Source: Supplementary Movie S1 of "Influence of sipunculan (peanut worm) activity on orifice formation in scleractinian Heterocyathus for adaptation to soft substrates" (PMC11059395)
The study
The authors examine Heterocyathus, a small solitary coral of soft seafloors off Okinawa, Japan. A sipunculan (peanut worm) lives in a tunnel in its skeleton. The tunnel has one main opening (the orifice aditus) and the coral's side also has small pores. They study skeletal structure by electron microscopy and X-ray CT, and watch living corals and worms in tanks.

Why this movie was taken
It is part of the observations of worm behaviour; what the pores are for is debated, and one earlier proposal is that waste leaves through them. It is a time-lapse of a live, untreated coral with its worm, in a single view. Live specimens were viewed under water with a digital microscope; colours are natural, with no stain or fluorescent marker. Scale bar 0.5 mm. No clock is printed, and the frame interval and duration are not stated. Which of the two coral species studied is shown is not stated. Many frames are repeats (about 47 distinct of 378).

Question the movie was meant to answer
What does the worm do at the coral's surface during the recording, and does it release waste there; if so, how and where?

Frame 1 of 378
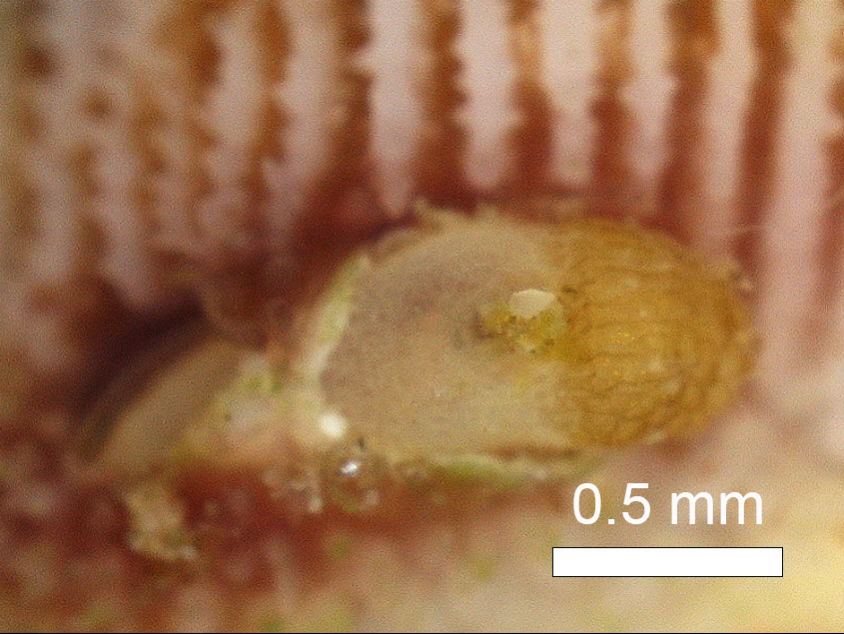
A sipunculan worm, probably an *Aspidosiphon*-type species, shares this coral's skeleton and has its front end exposed beside the coral's toothed, pale ribs (costae), with red-brown coral tissue between them. Such worms feed on deposits, swallowing sediment with an extensible introvert and also using it to drag the coral across soft seafloor. Their gut is a coiled U, so the anus lies dorsally near the front of the trunk, close to a hardened plate, the anal shield, that can plug the burrow. A worm inside a tunnel could therefore void waste at the main opening without needing the side pores, and the movie tests whether it does.

Here the worm appears partly emerged and quiet. The golden-brown, furrowed end is probably the shield, and the smoother, pale, finely speckled part is trunk wall. No extended introvert can be recognised. The tan surface in the dark recess behind may be more of the trunk, but one still image cannot settle that.

At the border between trunk and shield, where an anus would be expected, sits a small yellowish clump holding a pale grain about 0.1 mm across. It could be gut waste beginning to emerge, or sediment stuck in mucus; visible outflow from this spot would favour waste.

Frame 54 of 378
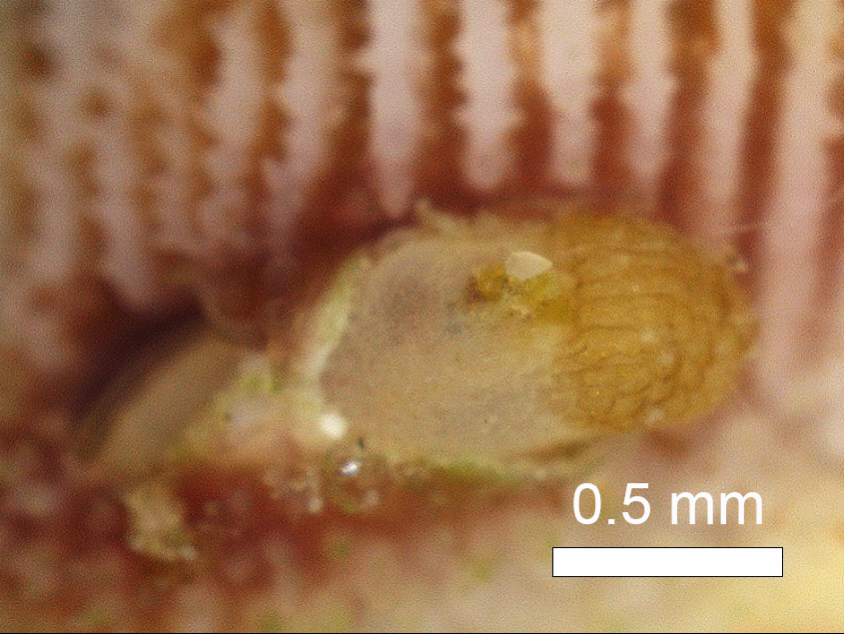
The worm is alive and actively shifting its exposed front end, probably by uneven contraction of body-wall muscle against its fluid-filled coelom. The shield's furrows move about 0.06 mm toward the costae while the trunk wall farther back moves only about 0.02 mm and the coral stays put. This suggests a partial roll or tilt of the front end rather than emergence from the tunnel.

The clump travels farther, about 0.08 mm toward the costae. On the way it also slides about 0.07 mm back along the trunk and returns, while the trunk–shield border hardly moves lengthwise. It is therefore not simply riding on the skin: it rocks about the border as if its base were anchored or being worked from below, which fits material held in the anus better than loose sediment, though a mucus tether could do the same. Darker brown material becomes visible on its trunk side during the shift. That could be fresh gut contents or a face newly turned into view; the clump has not clearly grown, and nothing has detached, so defecation remains unproven.

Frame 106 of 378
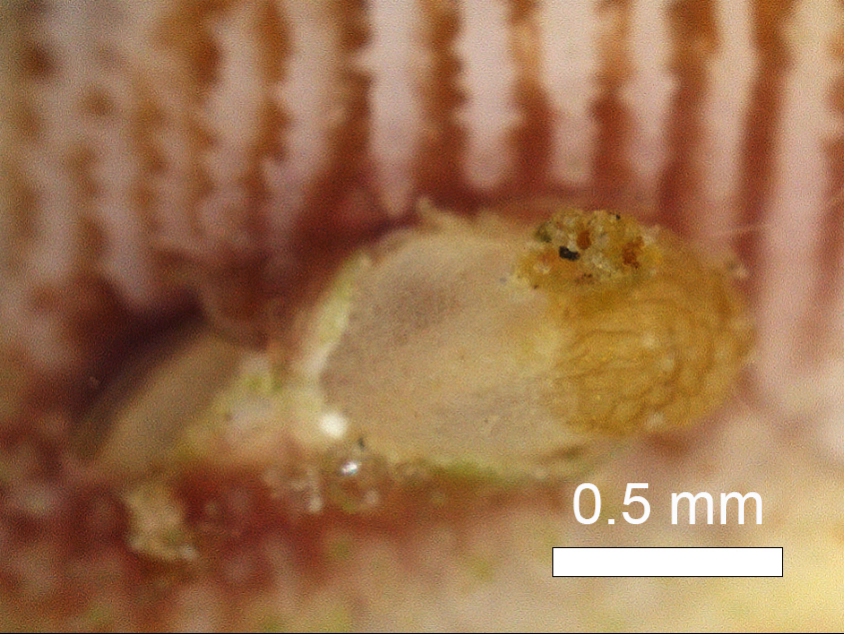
The worm is probably defecating at the exposed trunk–shield border. The mass there first builds up while the shield stays nearly still: dark and red-brown grains emerge on its trunk side, and the pale grain is pushed onto the shield and turns, as if material were being fed in from behind. A larger, faster change follows late in the interval. The mass is now about 0.3 mm long, has shifted toward the costae over the shield's edge, and shows a different face of packed mineral-like grains, with the pale grain out of sight.

Body rolling no longer explains this, because the mass moves relative to the shield. Growth from one spot fits a sediment-filled gut emptying through the anus, pushed by rectal or body-wall contraction, with mucus probably binding the grains. Some of the apparent enlargement may be the mass rising into focus or rotating. The opening itself is hidden, and release is not yet shown: the mass still rests against the worm.

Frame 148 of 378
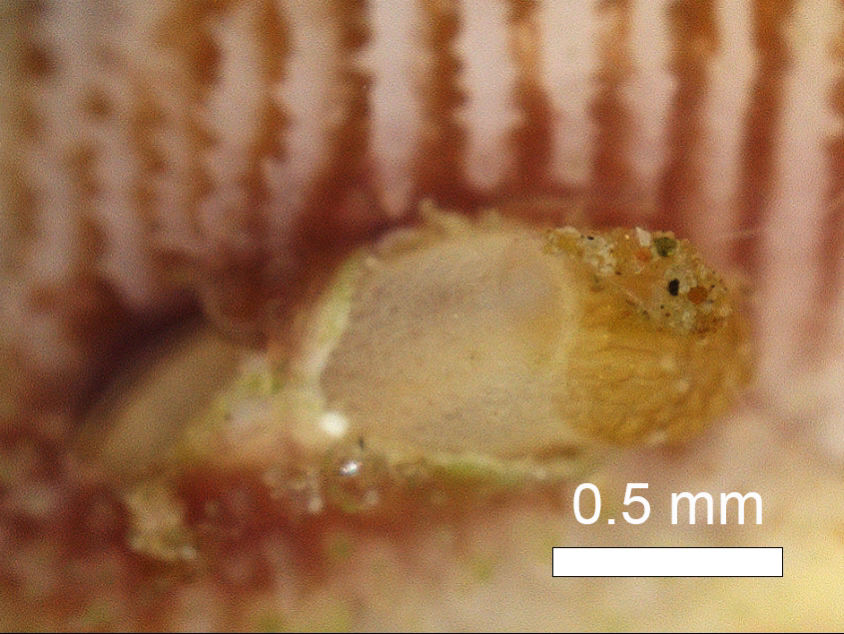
The worm goes on expelling material, and the mass now looks like a cohesive faecal string lengthening from behind. The dark grain and its red-brown neighbour stay together and serve as landmarks. The part ahead of them changes little, while the part on the trunk side roughly doubles, from about 0.14 to 0.29 mm, as new mineral-like grains appear there. Some of that gain may come from the mass turning to show more of its side, but addition at the rear is the simpler reading and strengthens the case for defecation.

Output looks steady rather than pulsed: that rear part grows in every successive image, by about 0.03–0.05 mm each time, so the hindgut is probably being squeezed continuously. What is abrupt is the last step, when the whole string swings forward over the shield. The dark grain ends about 0.25 mm farther along the worm, whereas the border moves only slightly, so the trunk is not simply carrying it. Until that swing the string's rear end rests on the pale trunk wall about 0.1 mm behind the border, where the hidden anus probably lies; it then lies against the border on its costae-facing side. It has not clearly come free.

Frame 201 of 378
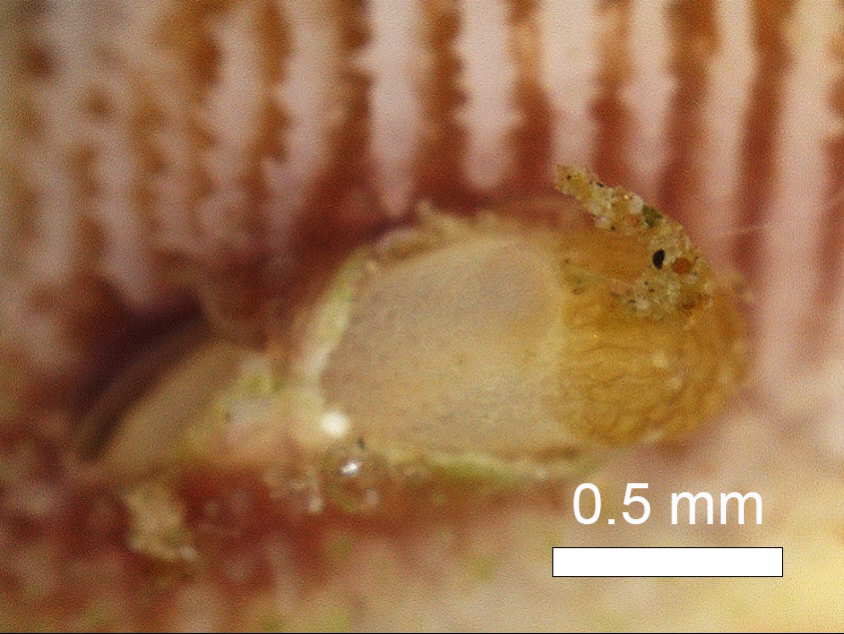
The worm has probably finished this bout of defecation. The faecal string's trunk-side end has come away from the trunk–shield border and stands free over the costae, while its other end still rests on the shield. The separation is already complete early in the interval: the free tip swings about 0.15 mm outward, pivoting near the dark grain, and then barely moves. The stretch from dark grain to tip stays close to 0.29 mm, so no obvious new material is being added there. Its tapered end would fit pinching off by an anal sphincter, although a small tilt of the worm or water movement could have lifted it.

The string swings as one piece, which supports binding by mucus. A few grains and a faint strand, perhaps mucus, still reach from the border to the mass. With the string gone, a rounded, slightly translucent patch about 0.13 mm wide shows in the trunk wall where its rear end had rested. It may be the end of the hindgut seen through the skin, but no anal opening is resolved.

In the neighbouring recess the edge of the tan surface draws back by about 0.03 mm in the same early part of the interval, while the coral stays still. That is a first hint that it is more of the worm's trunk, narrowing as the squeeze ends.

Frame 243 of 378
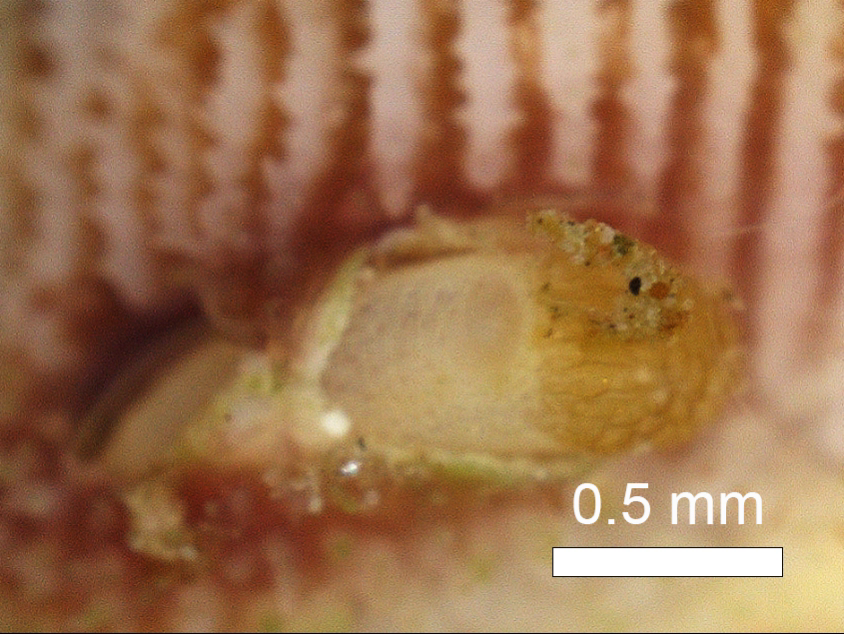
The worm is repositioning its body while still carrying the faecal string, with no clear sign of further output. After slight back-and-forth shifts, it makes a quicker movement late in the interval: the trunk–shield border draws back about 0.05 mm, the trunk's costae-facing edge pulls away from the coral, and that side rolls farther into view. Circular and longitudinal body-wall muscles acting on the coelomic fluid probably produce this combined roll and slight withdrawal.

The dark grain moves about 0.08 mm, and the small grains at the border move almost the same way, so the body is carrying the string. The stretch from dark grain to free tip stays near 0.27 mm, slightly foreshortened, which supports a pause in defecation. Mucus probably keeps the string stuck to the shield.

A rounded patch becomes clearer in the trunk wall beside the border. It may be a contraction dent or hindgut showing through, but no anal opening is resolved. The waste remains on the worm.

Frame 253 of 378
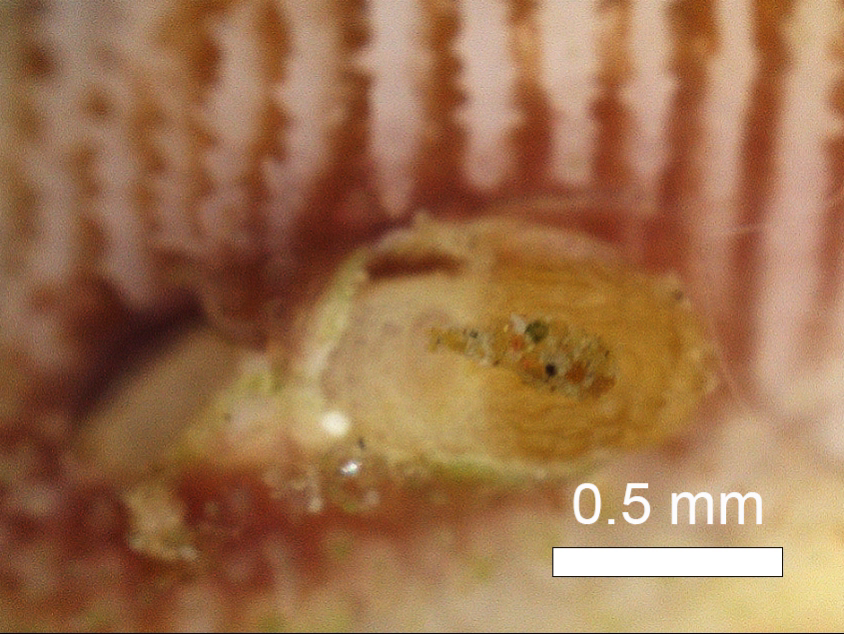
The worm makes its largest trunk movement so far while carrying the finished faecal string, probably rolling about its long axis and withdrawing slightly, with no sign of further output. The trunk–shield border draws back about 0.11 mm, a dark gap widens between the trunk and the pale rim on the costae side, and shield surface formerly hidden on that side turns into view. In the same step the tan surface in the neighbouring recess swells outward by about 0.04 mm and covers roughly a third more area, closing the dark gap above it, while the coral does not move. This surface is therefore probably more of the worm's trunk, seen through a second opening and thickening as the body shortens, as a fluid-filled body must when its longitudinal muscle contracts.

The string moves nearly as one piece, its dark grain travelling about 0.26 mm away from the costae. The distance from that grain to the tapered end stays near 0.27 mm, so defecation still appears paused. However, the grain now lies closer to the border, about 0.13 rather than 0.22 mm, and the tapered end overlies the trunk. The string may therefore be slipping on the shield as its mucus grip loosens, though tilting could foreshorten the gap. It has not left the worm, and the anus remains unresolved.

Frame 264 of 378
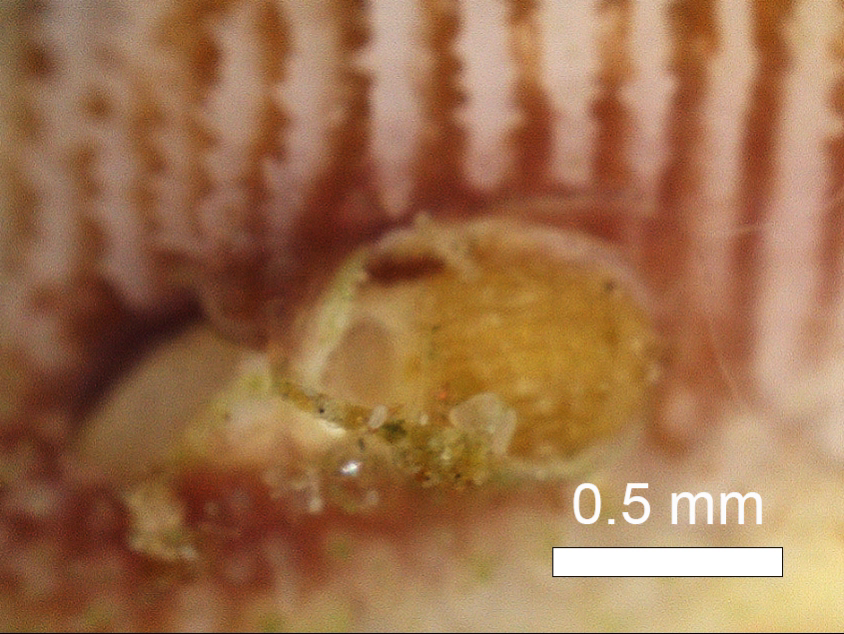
The worm is withdrawing into its tunnel, and the faecal string is coming off its body at the main opening. The trunk–shield border and the far edge of the shield draw back together by about 0.13 mm, so the whole front end retracts, probably by shortening of longitudinal body-wall muscle. The string travels much farther, nearly 0.4 mm: about 0.2 mm away from the costae and 0.3 mm back along the worm. It now lies across the opposite rim, its tapered end reaching onto the surface outside. This relative motion supports the earlier suggestion that its mucus grip was slipping.

A rim that simply held the string would make it lag behind the worm, yet here it outruns the worm in the direction of retreat. Something else probably helped, such as rolling of the body, gravity, water drawn toward the tunnel, or a deeper retreat and return between images; the path itself is unseen. A pale, translucent grain reappears at the broad end, probably the one hidden since the early build-up, and the dark grain goes out of sight, so the string seems to have turned over. It still overlaps the shield's edge, so separation is incomplete. The rounded trunk patch is sharper, but its identity remains unclear and no further output is visible.

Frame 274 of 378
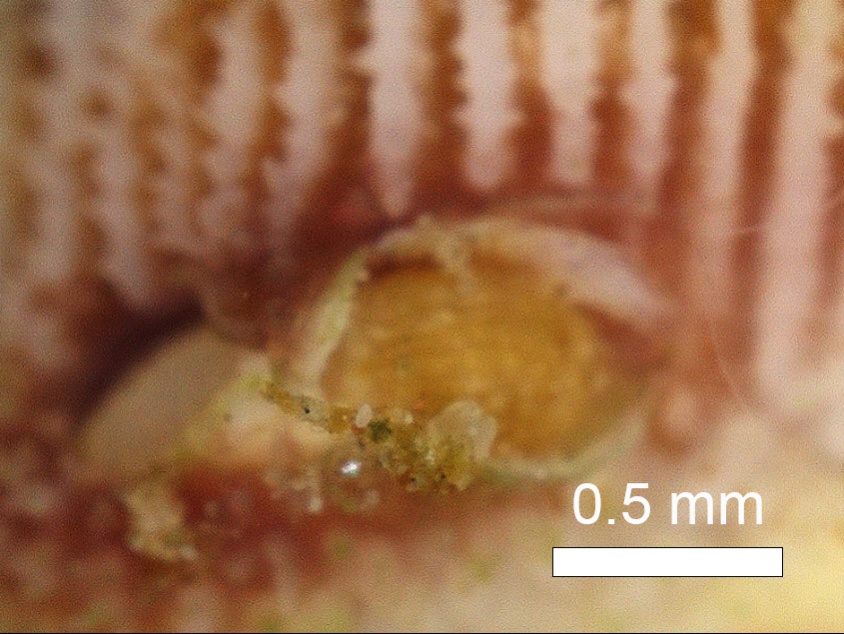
The worm withdraws farther into its tunnel, sliding out from beneath its waste. Surface marks and the far edge of the shield move back roughly 0.1 mm, while the trunk–shield border and rounded trunk patch disappear behind the near side of the opening. A strip of the opening's far wall is newly exposed. Continued shortening of longitudinal body-wall muscle would explain this, with some rolling or tilting, and the shield now occupies much of the entrance without sealing it.

The faecal string follows only about 0.03–0.05 mm, keeping its grain order and lying across the rim. This lag supports its transfer from the worm to the opening's edge: the rim now probably holds most of it, while residual mucus or friction still drags it slightly. Its broad end overlaps the shield, so complete release is not yet shown. No new output appears. The tan surface in the neighbouring recess keeps the enlarged outline it reached as the withdrawal began, as expected of a shortened trunk that stays thick.

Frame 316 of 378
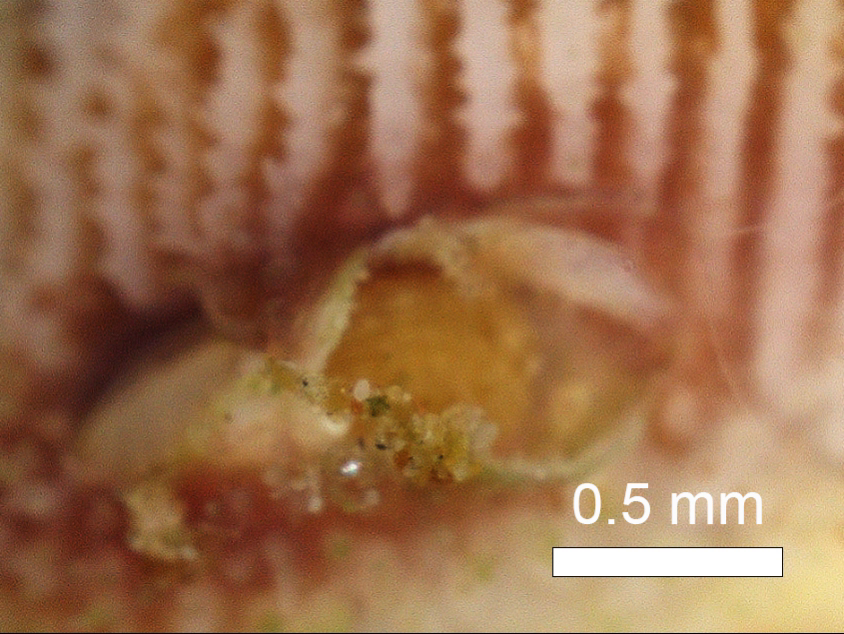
The worm pulls deeper into its tunnel in small steps, leaving most of its waste on the rim. The far edge of the shield draws back about 0.15 mm or slightly more, mainly early and again at the end, and becomes darker and less sharp as it sinks. The opening's far side is now exposed, so the shield is withdrawing rather than plugging the entrance. Longitudinal body-wall shortening remains the likely cause.

The faecal string does not follow this retreat. A dark-green grain near its middle shifts only about 0.05 mm, toward the costae, while the broad end stays almost in place. The black grain and its red-brown neighbour, hidden since the string reached the rim, turn back into view, so the string rolls slightly and has kept its structure. Residual mucus or rubbing contact with the worm could turn it, but the rim now carries most of it. Its broad end still overlaps the shield in this view, so complete release is unproven, and no new waste appears.

In the neighbouring recess the tan surface shrinks back a little from its swollen outline, and late on its end nearest the main opening starts to darken toward yellow-brown.

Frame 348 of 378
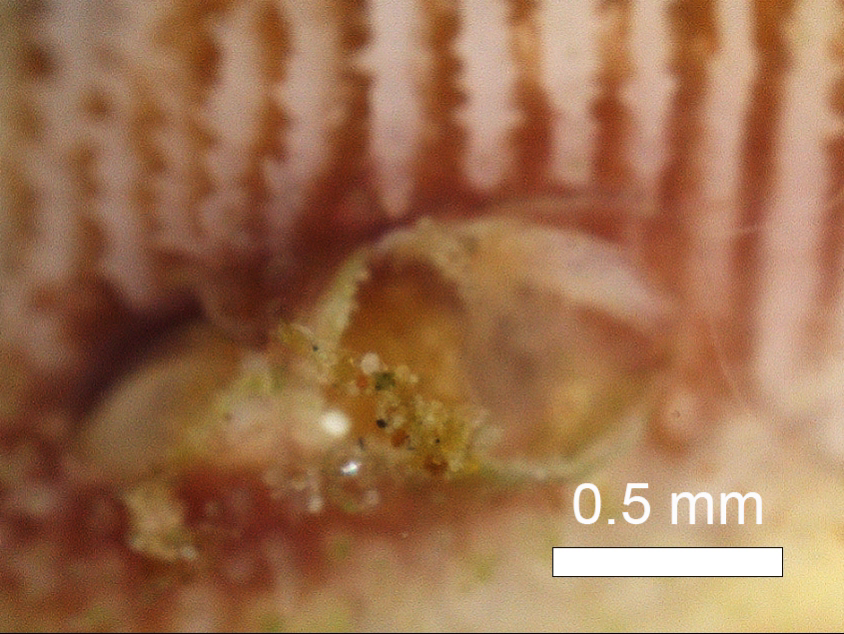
The worm keeps withdrawing into its tunnel and then almost stops, while its waste stays at the main opening. The shield's far edge retreats another 0.15 mm or so in two early steps, then barely moves. In step with this, a golden-brown surface like the shield spreads into the neighbouring recess from the side facing the main opening, advancing about 0.17 mm over the tan surface and slowing at the end. The coral around it does not change. The recess is therefore probably a second opening onto the same tunnel, and the shield is sliding past it behind the trunk. Continued longitudinal body-wall shortening fits this, with the late slowing probably a pause.

The faecal string stays sharp and intact, its grains in the same order, so it lies nearer the surface than the shield. It pivots near its broad end: the dark grain moves about 0.05 mm toward the costae and the tapered end slightly more, mostly early. This is roughly across the shield's path, so simple dragging is unlikely; a mucus tether or displaced water may have turned it. The shield's edge has passed behind much of the broad end, strengthening the case for support by the rim. Complete detachment is still unresolved, and no new waste appears at either opening.

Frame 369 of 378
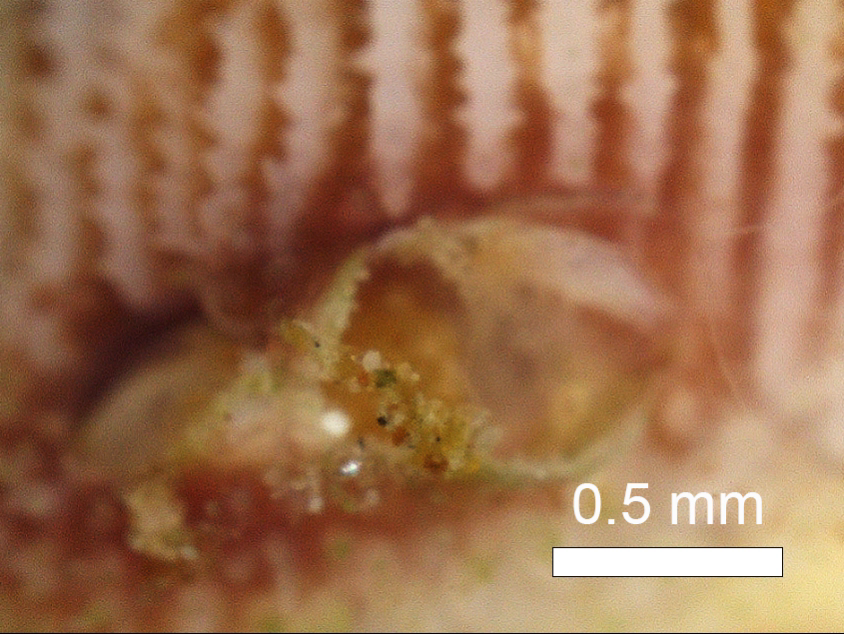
The worm is now close to rest in its withdrawn position, and its waste stays where it was left at the main opening. The shield shows no clear further retreat in the main opening and no return toward it. Through the neighbouring recess, however, the golden-brown surface creeps about 0.02 mm farther and the tan surface beside it darkens a little more, so the last of the withdrawal, or a slight roll, is still settling before the worm pauses. Body-wall muscle is probably just holding the retracted length.

The faecal string keeps its grain order, and its dark grain shifts by no more than about 0.01 mm. Its stability with the worm nearly still fits support by the rim and binding by mucus. It also suggests that neither water flow nor cilia on the coral's surface, if present, are clearing it yet, though the elapsed time is unknown. With so little relative motion, this interval cannot show whether a mucus tether to the worm remains.

No new waste appears. The movie so far supports defecation at the main opening. The worm's body is visible through one neighbouring opening without waste there, but openings outside this view are not tested.

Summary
The worm probably voids sediment-filled waste from its exposed front end, then leaves it at the tunnel's main opening by withdrawing. No clock is given, so times are frame numbers. At frame 1 a small clump already sits at the trunk–shield border, where a sipunculan anus is expected. The front end shifts by frame 54 and the clump rocks about the border. By frame 106 the mass builds up, and by frame 148 it has lengthened steadily from its trunk side into a grain-packed string, probably pushed by hindgut or body-wall contraction and bound by mucus. By frame 201 its rear end is free and growth has stopped. The worm then rolls and draws back slightly (frames 201–253), carrying the string. Between frames 253 and 264 the string slips off to the rim, and it stays there as the worm retracts, probably by longitudinal muscle shortening. Through a neighbouring opening the trunk appears to thicken as withdrawal starts (frame 253), and the shield slides into view there by frame 348. Withdrawal slows by frame 348 and has nearly stopped by frame 369. The coral shows no obvious response.

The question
The movie answers partly, and quite strongly in favour of waste release at the main opening. The worm stays partly emerged, shifts and rolls, probably defecates, then withdraws. Growth of the mass from the trunk–shield border (frames 54–148) and its separation there (by frame 201) show probable output; frames 253–316 show its transfer to the rim, and frame 369 shows it remaining there. The opening is about 0.85 by 0.55 mm, closer to the roughly 1 mm main aperture than to the 0.33 mm mean side pore measured in *Heterocyathus* elsewhere (PMC8928893). The anus is never resolved, a clump is present from the start, and complete detachment from the worm is not proven. Sediment stuck in mucus is a weaker alternative. Waste need not leave through the pores, but this single view cannot show that it never does.

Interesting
First, withdrawal leaves the waste outside: the string lags behind the retracting shield and stays on the rim (frames 264–316). Wiping by the rim is not the whole cause, because in the step that brought it there (frames 253–264) the string moved nearly 0.4 mm, farther back than the worm did. Rolling, gravity or water drawn toward the tunnel may have carried it. Faster recordings from the side, in still and flowing water, would test this.

Second, the waste stays cohesive through turning and transfer, which suggests a mucus binding that could keep loose grains out of the tunnel. Cohesion is clear; its cause and benefit are guesses. Collected strings could be stained for mucus and their grains compared with the tank sediment.

Third, the tan surface in the neighbouring recess behaves like the worm's trunk behind a second opening. It swells by about a third in area as the worm starts to withdraw (frame 253), and a golden-brown surface like the shield then spreads into it (frames 316–348) while the coral stays unchanged. Confidence is fairly good that this is the worm; whether the opening is one of the pores is a guess. It offers a window on the body inside the tunnel, and no waste is seen leaving there. CT of the same specimen would show whether it joins the tunnel.

